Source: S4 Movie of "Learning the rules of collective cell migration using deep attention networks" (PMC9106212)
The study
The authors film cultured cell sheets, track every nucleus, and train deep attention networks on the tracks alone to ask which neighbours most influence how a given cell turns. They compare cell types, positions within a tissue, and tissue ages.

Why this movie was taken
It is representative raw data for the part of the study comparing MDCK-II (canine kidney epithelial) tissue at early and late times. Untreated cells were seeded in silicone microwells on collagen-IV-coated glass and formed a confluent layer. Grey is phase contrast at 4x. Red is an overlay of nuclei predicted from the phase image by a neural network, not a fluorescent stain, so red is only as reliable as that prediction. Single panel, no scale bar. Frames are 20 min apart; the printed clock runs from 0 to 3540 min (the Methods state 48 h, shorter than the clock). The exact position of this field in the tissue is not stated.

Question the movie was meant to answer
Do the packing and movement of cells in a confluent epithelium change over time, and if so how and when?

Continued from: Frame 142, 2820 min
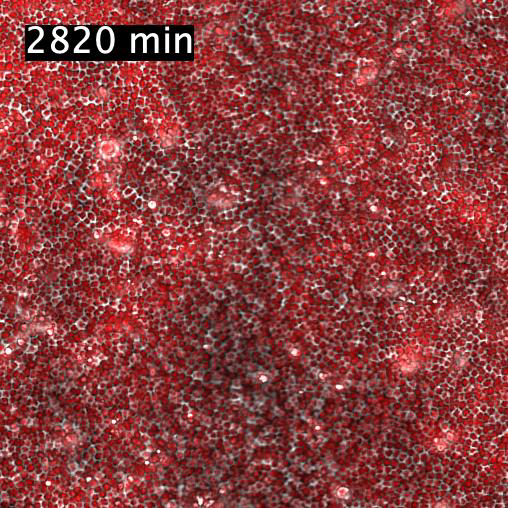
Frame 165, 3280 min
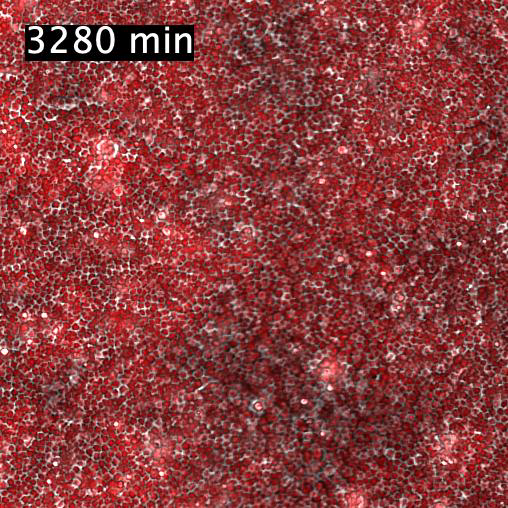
The sheet is essentially arrested, though local crowding can still relax. Over four hours a typical neighbourhood shifts less than a tenth of a cell diameter, and even the most mobile tenth seldom more than a sixth of one, so cells jiggle in place without flowing. Refractile bodies below the anchored upper-left body, and several right of centre, shift from almost nothing to about two diameters in 460 min; where they outrun the layer they are probably sitting on top of it.

The remaining larger polygons at left give way to smaller ones, but predicted nuclei no longer rise overall, at roughly twice their starting number. Division is therefore probably rare or matched by loss. In the dense core of other large MDCK tissues, cells become nearly quiescent and stop progressing through the cell cycle (PMC7498264); no cell-cycle marker shows that here.

My claim that crowded foci now last was too broad. The patch beneath the anchored body and one at lower right persist, but the lower left-hand focus fades by about 2980 to 3040 min. The one right of the lower centre also disperses, while another gathers to its left by 2980 min and remains at 3280 min. Near the upper-left edge, a bright seam is clear by 3120 min and persists, perhaps a buckle in the compressed layer.

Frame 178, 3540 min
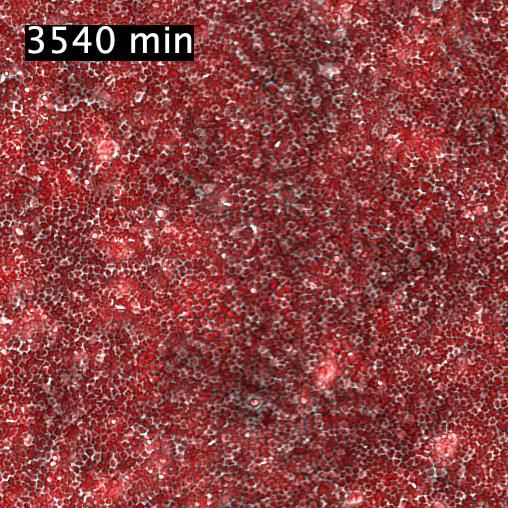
The sheet ends as a dense, arrested epithelium, in which cells still adjust locally but hardly travel. Cells keep their places to within about a tenth of a diameter over four hours. The anchored upper-left body, the refractile cell below it, the pair at lower middle and one right of centre all stay within about a cell diameter over 260 min. Overall packing shows no further increase, so division may now be rare or balanced by loss.

Crowded foci at lower right and right of the lower centre hold their places, suggesting that confined neighbours cannot flow back. The patch beneath the anchored body, which I had called persistent, fades from about 3360 to 3400 min, while a smaller crowded group forms below it by 3460 min. Some refractile bodies vanish, perhaps through detachment or reintegration after mitosis.

Across the movie, cells first speed up and crowd by about a quarter, then thin slightly while the layer streams outward to about 920 min, and tighten steadily from about 960 min. Slowing sets in from about 1500 min and is nearly complete by 2300 min. Sustained tightening thus begins before slowing, and the two then proceed together. That fits crowding restraining movement, but junction maturation with age could contribute, and one field cannot separate them.

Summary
MDCK-II cells form a sheet in which each cell can crawl but is mechanically coupled to its neighbours, presumably through cadherin junctions and actomyosin, so one group's movement stretches or compresses the next. The sheet is confluent at 0 min but unevenly packed. Over the first 500 min cells speed up from about 0.7 to 1 diameter per hour, several visibly divide, and predicted nuclei increase by about a quarter. A common stream toward the right then spreads the layer outward by 6 to 7% of its area per hour, and density falls by about 9% to around 920 min although division probably continues. Until about 1400 min crowded and stretched patches form and relax side by side as cells converge and draw apart, often within 100 min early on; brief dark slits and a furrow close again. Density rises again from about 960 min. Outflow ends by about 1560 min, and slight convergence follows to about 2160 min. Movement falls from about 0.95 diameter per hour at 1400 min to 0.3 at 2120 min and 0.13 at 2440 min. Packing levels off by about 3000 min at roughly twice the starting number, and the tissue is arrested.

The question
Yes, for this field: both packing and movement change, and neither follows one simple trend. Predicted nuclei go from about 1,490 at 0 min to 1,870 near 500 min, 1,700 near 920 min, 2,200 at 1720 min, 2,800 at 2440 min and about 3,000 at the end; the late values are less certain because the predictions dim. Cells are fastest between about 500 and 900 min, slow from about 1500 min and nearly stop by 2300 min. The cell borders themselves show this, so it does not depend on refractile bodies, some of which are loose. Between about 1560 and 2300 min density rises by roughly a quarter while speed falls about five-fold. That fits crowding restraining motion, as reported for large MDCK sheets (PMC7498264). But cells at 0 min, when the sheet was loosest, were slower than at 600 min, so density alone does not set speed, and age and density rise together later.

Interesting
1. An upper-left refractile body keeps nearly the same place from 0 to 3540 min while cells stream past at up to a diameter per hour, and crowding repeatedly builds beside it. It may be shed material or a cell group stuck to the glass, obstructing flow. The anchoring is clear; its effect is a guess. Test with live/dead staining, confocal sections, and flow maps around immobilised beads.

2. Large crowded and stretched zones at lower left swap within about 160 min without the cells turning back. Cells pile up behind a slow group, then draw apart as it moves on, like a traffic jam rather than an elastic recoil. The flow pattern is well supported; why the group slows is unknown. Test with traction microscopy and with myosin or ERK inhibition.

3. Outward flow seems to mask division: from about 540 to 920 min density falls although the balance implies net production near 5% per hour. In expanding MDCK sheets, outward flow combined with a 16 h doubling time produces a similar low-density region (PMC7498264). A free edge beyond this field is likely but unseen. Test with a wider field, a cell-cycle reporter and blocked division.

